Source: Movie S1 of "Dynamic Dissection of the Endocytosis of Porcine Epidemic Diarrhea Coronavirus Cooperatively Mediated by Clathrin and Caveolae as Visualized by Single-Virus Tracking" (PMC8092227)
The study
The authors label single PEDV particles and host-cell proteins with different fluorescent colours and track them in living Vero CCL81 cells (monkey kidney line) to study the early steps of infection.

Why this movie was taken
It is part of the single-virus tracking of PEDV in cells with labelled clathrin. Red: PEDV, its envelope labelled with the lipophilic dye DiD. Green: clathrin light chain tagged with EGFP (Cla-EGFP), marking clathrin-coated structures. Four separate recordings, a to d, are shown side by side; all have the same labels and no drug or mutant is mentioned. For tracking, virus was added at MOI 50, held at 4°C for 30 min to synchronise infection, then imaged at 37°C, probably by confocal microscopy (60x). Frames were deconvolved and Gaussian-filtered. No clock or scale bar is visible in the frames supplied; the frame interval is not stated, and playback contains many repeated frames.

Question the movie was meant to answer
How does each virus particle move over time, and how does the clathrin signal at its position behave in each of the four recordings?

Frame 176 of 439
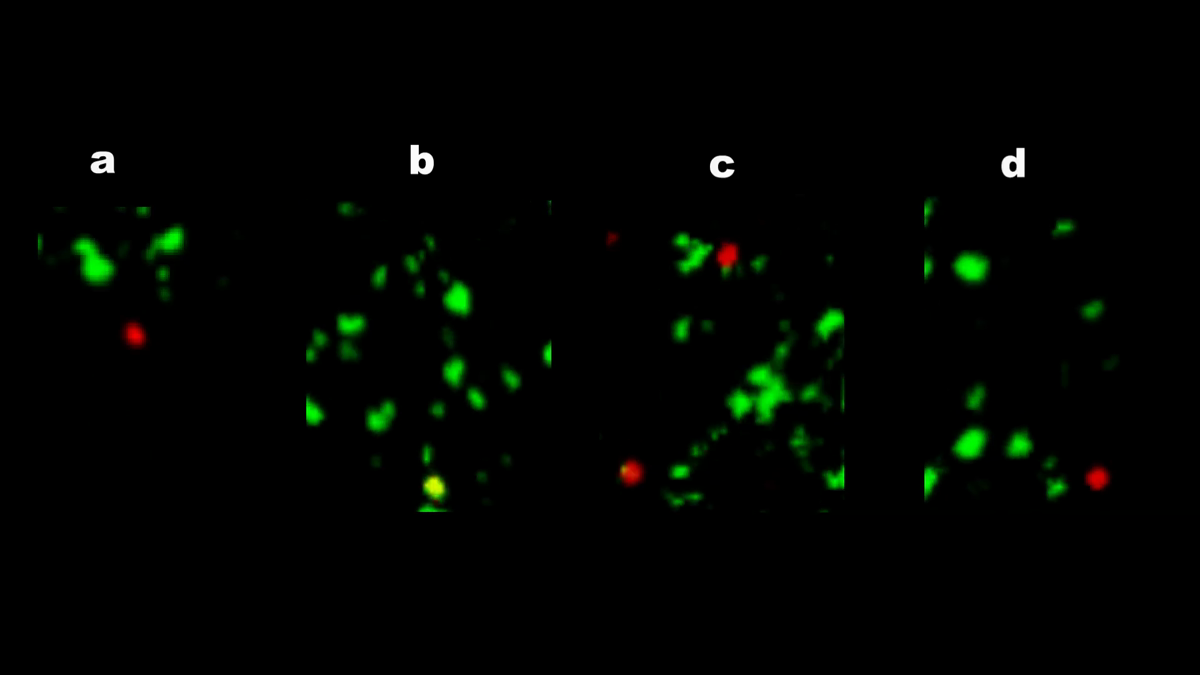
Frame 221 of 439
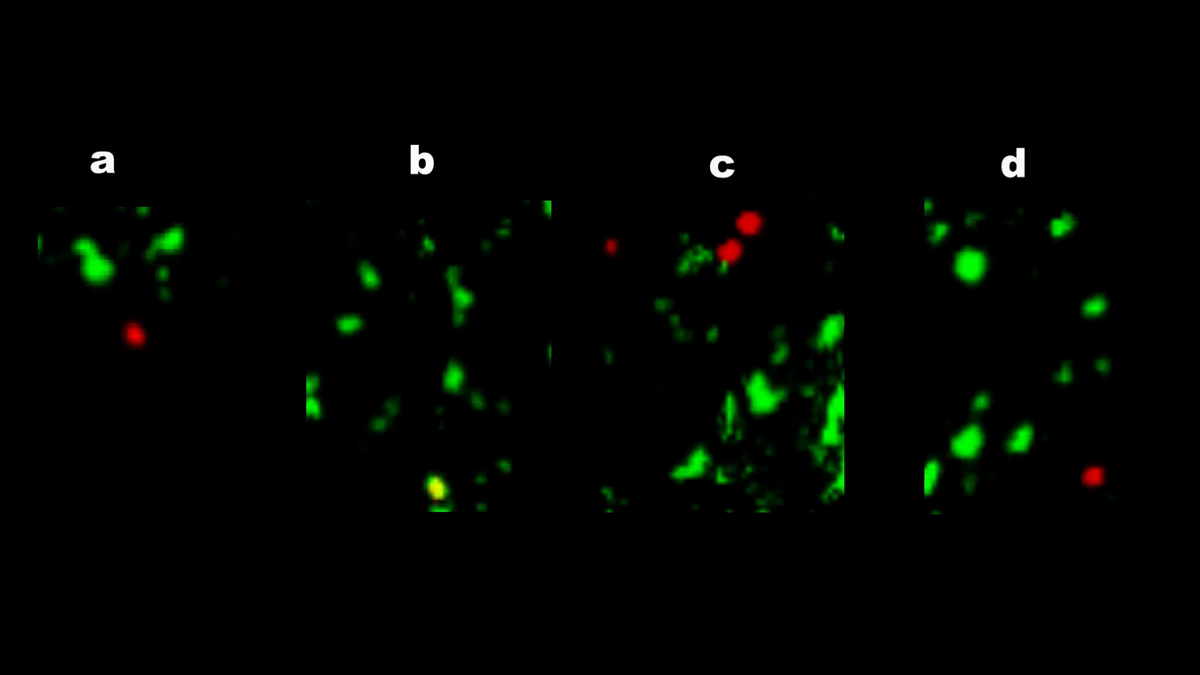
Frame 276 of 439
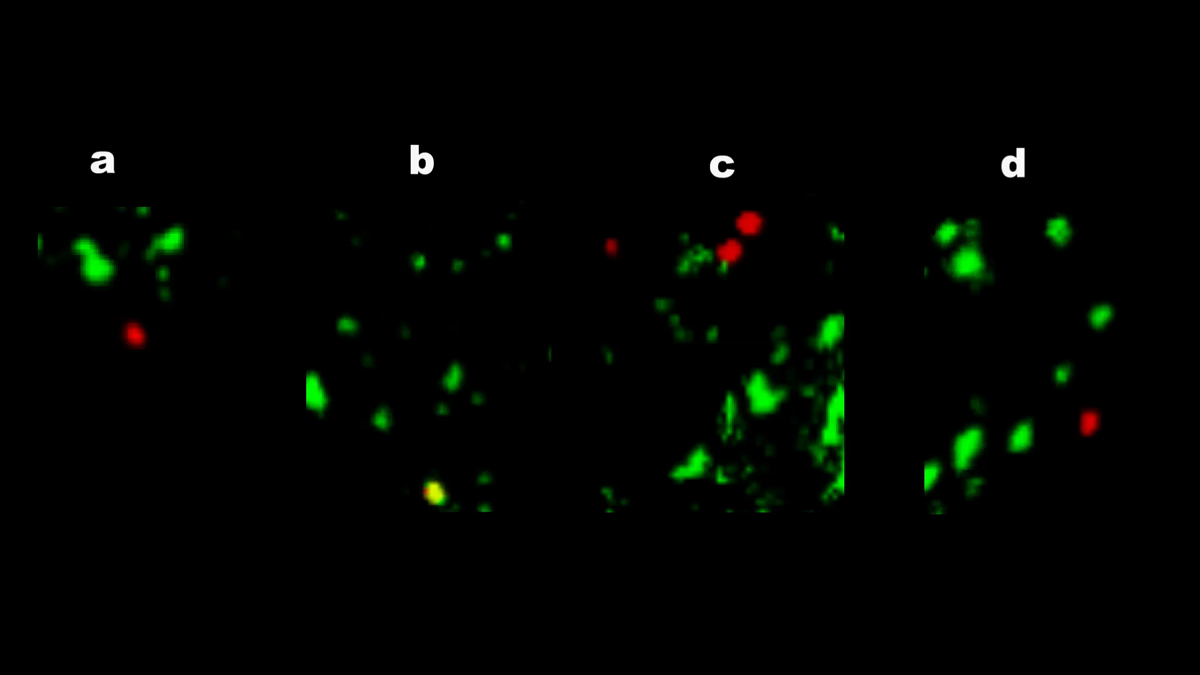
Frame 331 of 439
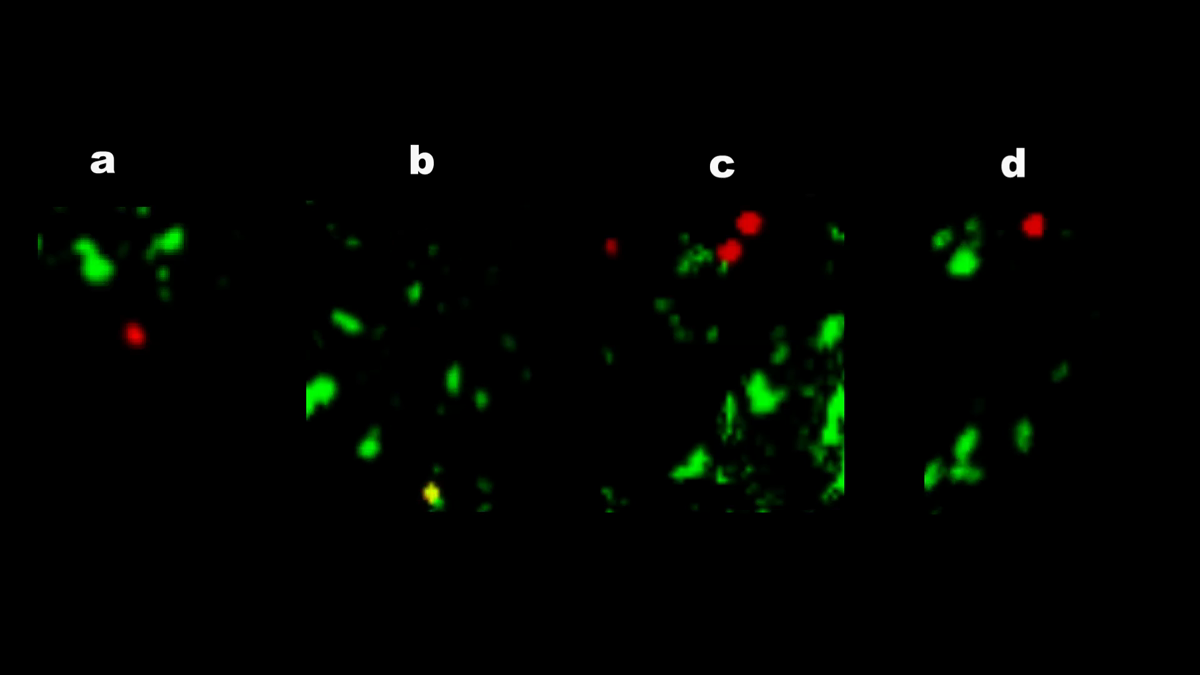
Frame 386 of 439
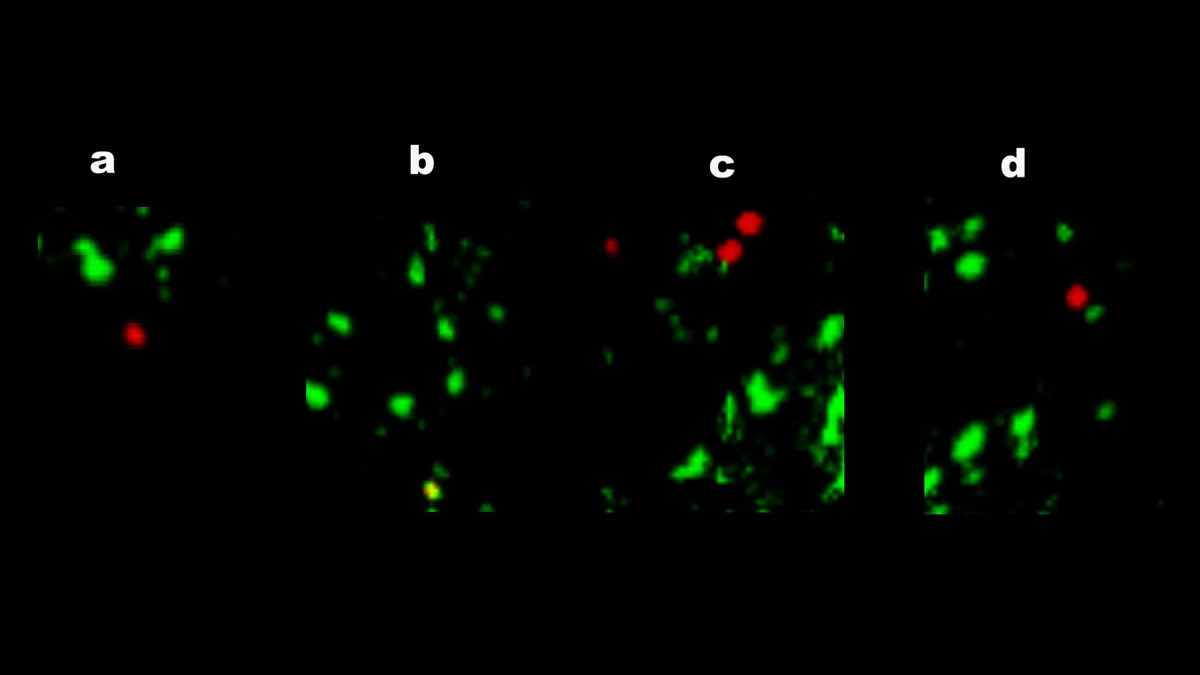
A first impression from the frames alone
Clathrin holds a long plateau at one virus while the cell's other clathrin fades, then slides aside. Seen: Cla-EGFP at particle b rises to a high, centred level by about 176 and holds it to about 313. Many other clathrin bodies in that cell shrink or dim over the same period. From about 351 the signal lies mainly to one side, and at 439 clathrin remains at the site without the virus. Established: ordinary coated pits usually finish and uncoat in about a minute, and large cargo can delay closure. Inference: this may be a stalled pit, an actin-dependent closure delay, or a clathrin plaque or hotspot holding the virus. Local retention against a falling background argues against a simple field-wide brightness effect. The frame interval is unknown, so abnormal duration is unproven.

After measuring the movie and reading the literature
Clathrin stays after one virus leaves
In one recording, a coronavirus particle sat with clathrin for nearly four minutes and then left within about one second while clathrin stayed at the site for the two images that remain; the paper already plots the long rise and plateau, and its sister recording shows the opposite order.

The deciding tests, depth imaging and AP2, dynamin or actin markers, do not exist for this recording. What follows is one particle in one cell, with mechanism untested.

A PEDV particle at the lower edge of recording b sits with clathrin for almost the whole movie. Clathrin at the virus roughly doubles by frame 176 and stays high to frame 313, while total clathrin elsewhere falls by about 60%. The plateau is real but flattened by display clipping; the paper's own Fig. 2J shows a slow ramp peaking near 150 s.

The clock can be recovered by inference. The panel has 176 distinct images and Fig. 2G gives 231.7 s, with a matching virus position at 229.2 s, so one image is about 1.32 s. The plateau lasts about 70 s and the association about 229 s, with a short interruption. That exceeds the source's CME durations, up to about 150 s, but is ordinary for plaques, 271+/-141 s, and not far beyond virus-loaded pits, 148+/-71 s.

Retention is not special to the virus. Four of 22 early clathrin spots brighten, and a virus-free body persists 217 s. The slide is about 0.1 um, below resolution; panel a has clathrin offset to the same side, and it was mainly the virus that moved. The first reader missed a brief excursion at 196-200 s, when virus and much of the clathrin signal leave the site and return.

Between frames 434 and 436 the virus jumps away with no detectable clathrin. The site keeps about 45% of its last signal, or about three-quarters of its level before a neighbour merged. Only two images follow, and the site fluctuates by up to half without any departure. The text says viruses enter after clathrin disappears. Panel a follows that order. S3c is ambiguous: clathrin is present after departure, but had fallen at the virus just before it. S5a is unreadable. So the count is one clear, one ambiguous and one contrary.

A virus on or beside a long-lived clathrin patch fits best (about 45%). A slow pit with a neighbouring body (about 30%) and overlap in depth (about 20%) remain open. The nearest work is the pits-and-plaques study PMC2731173. What is left as new is a single unremarked event in an already plotted recording, so interest is low.

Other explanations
1. A slow ordinary pit on large cargo, with an unrelated neighbouring clathrin body left behind: about 30%. For: a second body lies above-right for much of the late movie and merges late; VSV-loaded pits last 110+/-44 to 148+/-71 s and often plateau. Against: at 436 two residual spots remain, one close to the virus's former position.
2. Clathrin above or below the virus, or an internal clathrin pool, overlapping in a single confocal plane: about 20%. For: no z data, and the loss of other bodies could be a focus change. Against: virus and clathrin stay within about 0.15 um for most of the recording.
3. Display artefact alone: under 5%. Clipping flattens the plateau, but Fig. 2J shows the rise.
4. The red object at 436/439 is another particle: about 10%, not exclusive of the others. For: it moves about 121 px (roughly 3 um) in one image, faster than the 1.3 um/s maximum plotted in Fig. 2J. Against: no other red spot is tracked in the panel and the site spot vanishes as it appears.
5. Actin-dependent closure delay: compatible with 1 or the best explanation; untested.

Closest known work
Nearest: PMC2731173 (opened in part). Coated plaques reach a fluctuating plateau, last 271+/-141 s against about 62 s for pits, and hotspots make successive pits. Same: plateau and duration. Differs: no virus cargo in the passages read; plaques move inward before fission.
PMC2667253 (opened in part): VSV-loaded pits last 110+/-44 to 148+/-71 s with about 1.5-fold more clathrin and often a transient plateau. Same: virus with prolonged clathrin. Differs: clathrin then vanishes before fast transport.
PMC2592694 (opened in part): dengue joins pre-existing pits, 83 s mean colocalisation. Differs: clathrin disappears rapidly.
PMC12233901 (opened in part): same virus, later tracking study; no residual clathrin in the passages read.
PMC5511353, PMC6266293: search hits only, not opened.
Left as new: one PEDV event in which clathrin remains at the site when the virus leaves.

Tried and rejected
Uniform dimming or bleaching as the whole story: not supported, since body peaks stay near 180 while counts fall and some spots brighten. Retention unique to the virus site: rejected, 4 of 22 spots brighten. Stage shift as cause of the 374-381 excursion: unlikely, neighbouring clathrin does not shift with it. Sideways slide as a biological event: not supported, sub-resolution with a same-side offset in panel a. Dye left at the site after departure: only a faint compression-level signal. S3c as a clear repeat, as first claimed: withdrawn, since its virus-centred clathrin fell before departure.

